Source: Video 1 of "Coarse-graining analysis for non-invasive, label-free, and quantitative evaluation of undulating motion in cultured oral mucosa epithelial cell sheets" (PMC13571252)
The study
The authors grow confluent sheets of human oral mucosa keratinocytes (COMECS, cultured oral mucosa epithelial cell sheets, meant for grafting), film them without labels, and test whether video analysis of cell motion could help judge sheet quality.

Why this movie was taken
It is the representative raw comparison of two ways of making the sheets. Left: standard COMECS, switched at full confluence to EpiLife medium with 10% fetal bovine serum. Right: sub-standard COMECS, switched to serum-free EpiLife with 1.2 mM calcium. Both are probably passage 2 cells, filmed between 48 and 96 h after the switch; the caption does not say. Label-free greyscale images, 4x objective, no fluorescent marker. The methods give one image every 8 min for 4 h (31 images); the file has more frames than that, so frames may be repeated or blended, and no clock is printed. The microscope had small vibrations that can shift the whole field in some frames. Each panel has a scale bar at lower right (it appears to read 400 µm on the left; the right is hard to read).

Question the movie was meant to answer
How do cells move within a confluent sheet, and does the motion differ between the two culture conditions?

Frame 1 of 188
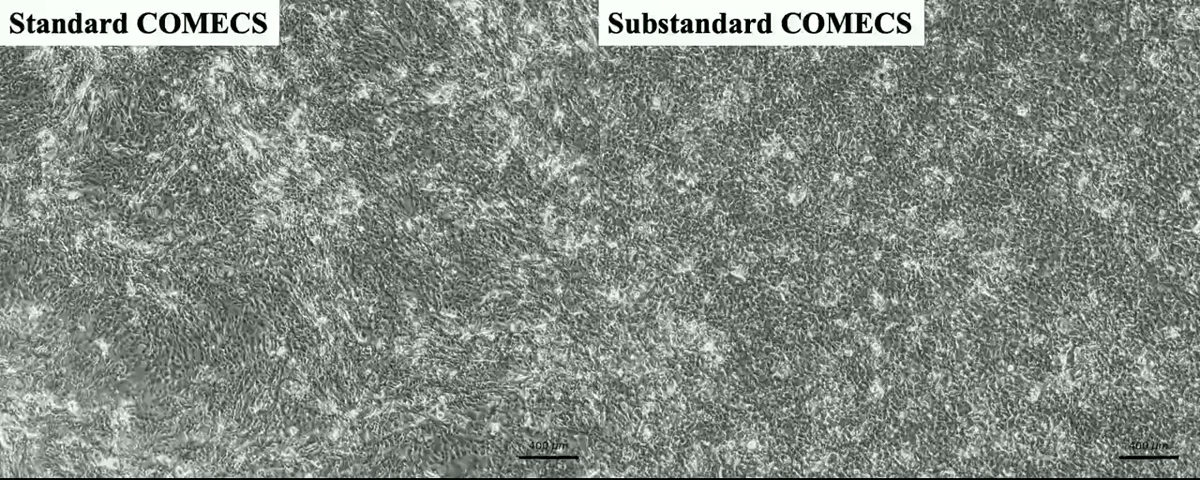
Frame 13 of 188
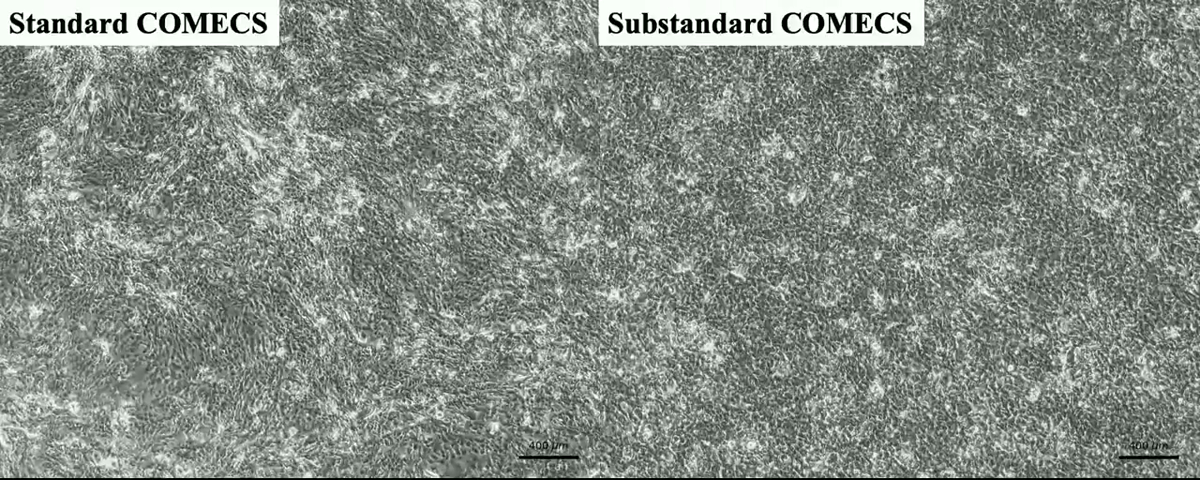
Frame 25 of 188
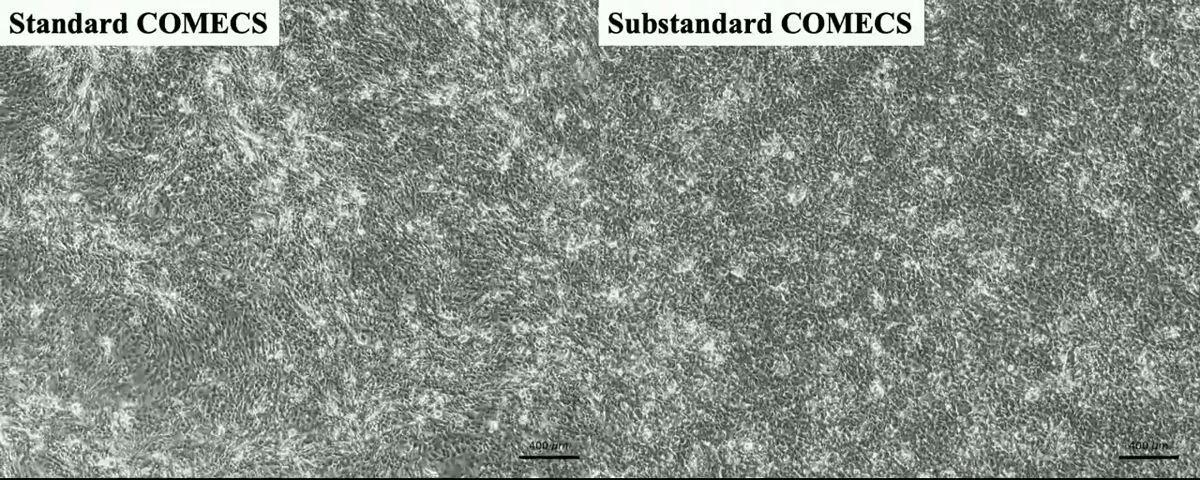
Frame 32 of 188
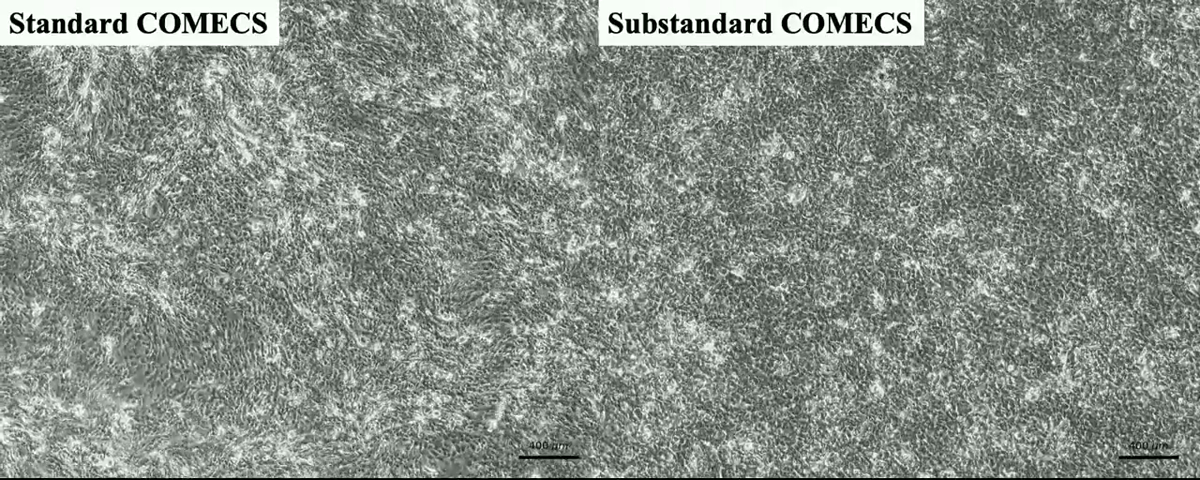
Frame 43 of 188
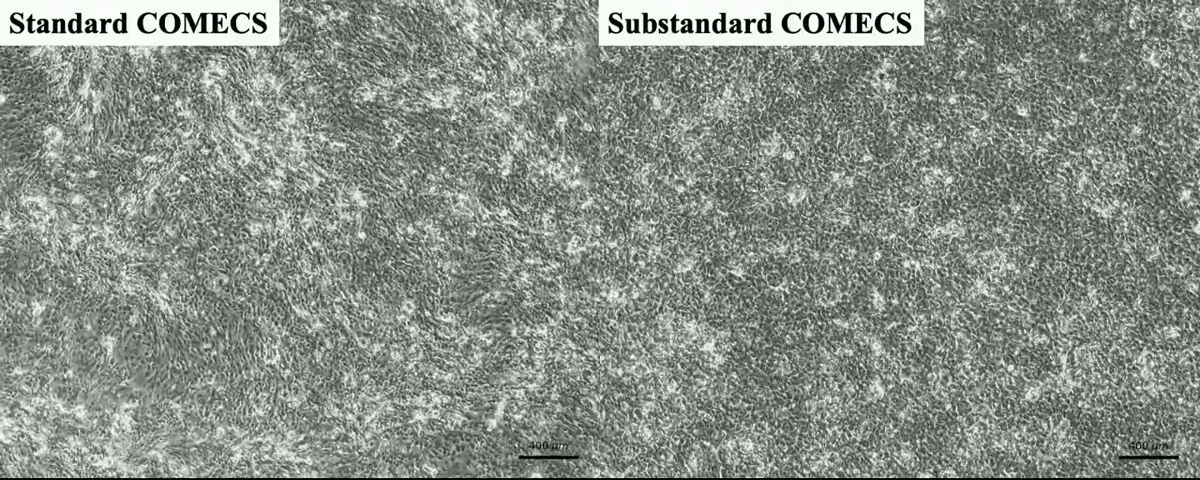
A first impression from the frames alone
Brightness follows local convergence and spreading, so it may act as a label-free readout of crowding or thickening. Bright patches strengthen where streams meet and the sheet darkens where cells flow apart. My summary records a correlation of about -0.8 between spreading and brightening. The inference is that crowding, thickening or piling up changes the phase contrast. It could be passive collision of crawling streams, or active contraction at bright foci that pulls cells in. The second possibility was not considered in the notes and would reverse cause and effect.

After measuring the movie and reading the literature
Cell sheet brightens where its cells converge
In one four-hour movie of one living oral cell sheet, patches that cells flowed into became brighter and patches that cells flowed out of became darker, in 55 of 55 strongly deforming regions, but whether the brightness means crowded or thicker tissue was not measured.

The main limits come first. This is one field of one sheet, no independent movie repeats it, and nothing in it measures height, density or force. What brightness means, and what drives the convergence, are untested.

What is seen is clear. The standard oral keratinocyte sheet streams at about 61 um/h, near the 51 um/h that the paper plots for such sheets. Some regions gather tissue and others are pulled thin. I measured motion after removing slow brightness from the images, followed tissue patches for 3.6 h, and compared area change with brightness. Of 55 strongly deforming 400 um blocks, 55 changed as described: 23 converging blocks brightened and 32 spreading blocks darkened. With finer blocks it was 176 of 185. The correlation was -0.93, with an interval of -0.95 to -0.91, and survived masking of the drifting bodies and clipping of bright pixels. Synthetic tests and a second tracking method exclude false divergence as the cause. Single 8-min steps are much weaker, -0.41.

Other footage adds little. Video 2 is the same recording. Video 3, small and slow, gave unstable signs, mostly positive over the longest window. The substandard sheet hardly moves, so its near-zero correlation is a weak control.

Cause and effect remain open. Brightening and convergence are simultaneous within about 2 min. With past motion held fixed, bright patches tend slightly to spread later, against bright spots pulling cells in. Yet the brightest tenth was still converging in four of four windows, and the brightest blocks converged next in 11, 10, 8 and 5 of 18. Persistent flow can explain that, but active contraction is not excluded.

Thickness is inference. In two frequency bands the cell texture tightened far less than when the first frame was warped by the measured flow, as overlap would give. A third band and the blob counts disagreed, and haze alters texture. I put thickening over planar crowding at about even.

The paper measures flow, speed and directional synchrony. The text, legends, and Supplementary Figs S1-S3 and S5 do not treat divergence or brightness; the main figures could not be opened. The nearest paper I opened shows converging myoblasts forming a second layer. What is left as new is a measured link between convergence and phase-contrast brightness in one keratinocyte sheet, physically unsurprising but possibly useful after height calibration.

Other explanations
1. Bright foci actively pull cells in. Mixed evidence, not excluded; about 15% for a bright-first form. Against: initial brightness correlates +0.38 with later divergence; with past divergence held fixed, brightness predicts slight later spreading (+0.068, interval 0.049-0.094; partial r 0.34-0.37). For: the brightest decile was still converging in 4 of 4 windows (-0.028, -0.048, -0.021, -0.003), and the brightest quarter of blocks converged next in 11, 10, 8 and 5 of 18 at four times (r -0.16, -0.25, -0.14, +0.01). Flow persistence (autocorrelation 0.95) could give this.
2. Contraction not marked by prior brightness, versus passive collision of crawling streams: cannot be told apart; brightening is simultaneous with convergence within about 2 min.
3. Optical-flow artefact. Negligible in synthetic tests and matched by rigid-window tracking. Under 3%.
4. Illumination, display change or drifting bodies. Field mean removed; fixed-pixel result survives; clipping and masking do not weaken it. Under 3%.
5. Local defocus as patches lift. Not excluded; about 10%. It would still be a height effect.
6. Piling up of bright surface cells alone. The dark floor also rises (20th percentile r -0.91) and clipping leaves -0.93. About 10%.

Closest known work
Nearest opened: PMC10019763 (passages), C2C12 myoblasts converge on stationary +1/2 defects, accumulate and form a second layer, filmed in phase contrast. Same: convergence leading to layering. Differs: myoblasts, defects, and no brightness-versus-divergence measure in the passages read.
PMC6131553 (passages): confluent human keratinocytes flow collectively after serum. Same: serum-driven flow without a wound. Differs: nothing found on divergence or brightness.
PMC6904747 (passages): phase-contrast optical flow of keratinocyte colonies measures average speed. Differs: no divergence, thickness or patch brightness in the passages.
PMC13768340 (passages): epithelial stratification by nucleation and growth. Differs: no such readout in the passages.
PMC6849568 (abstract) and PMC8128884 (abstract), not opened: phase-contrast cell counting; oral keratinocyte optical-flow speed.
Left as new: the measured link between accumulated convergence and phase-contrast brightness in one keratinocyte sheet. Monolayer area, volume and height studies are recalled only as a lead; searches did not find them.

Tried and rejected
Video 3 as a replicate: unstable, mostly positive at the longest window. Video 2 as a replicate: same footage. Matching Video 3 to a place in the main movie: no convincing location. Texture frequency and blob counts as a density measure: bands disagree and blob controls fail at larger scales. Lead-lag as proof of cause: flow too persistent; the regression of brightening on past divergence (-0.78) is not proof of order. My first report said bright patches nearly stopped converging and left out the earliest window (past -0.031, future -0.028); that claim is withdrawn.

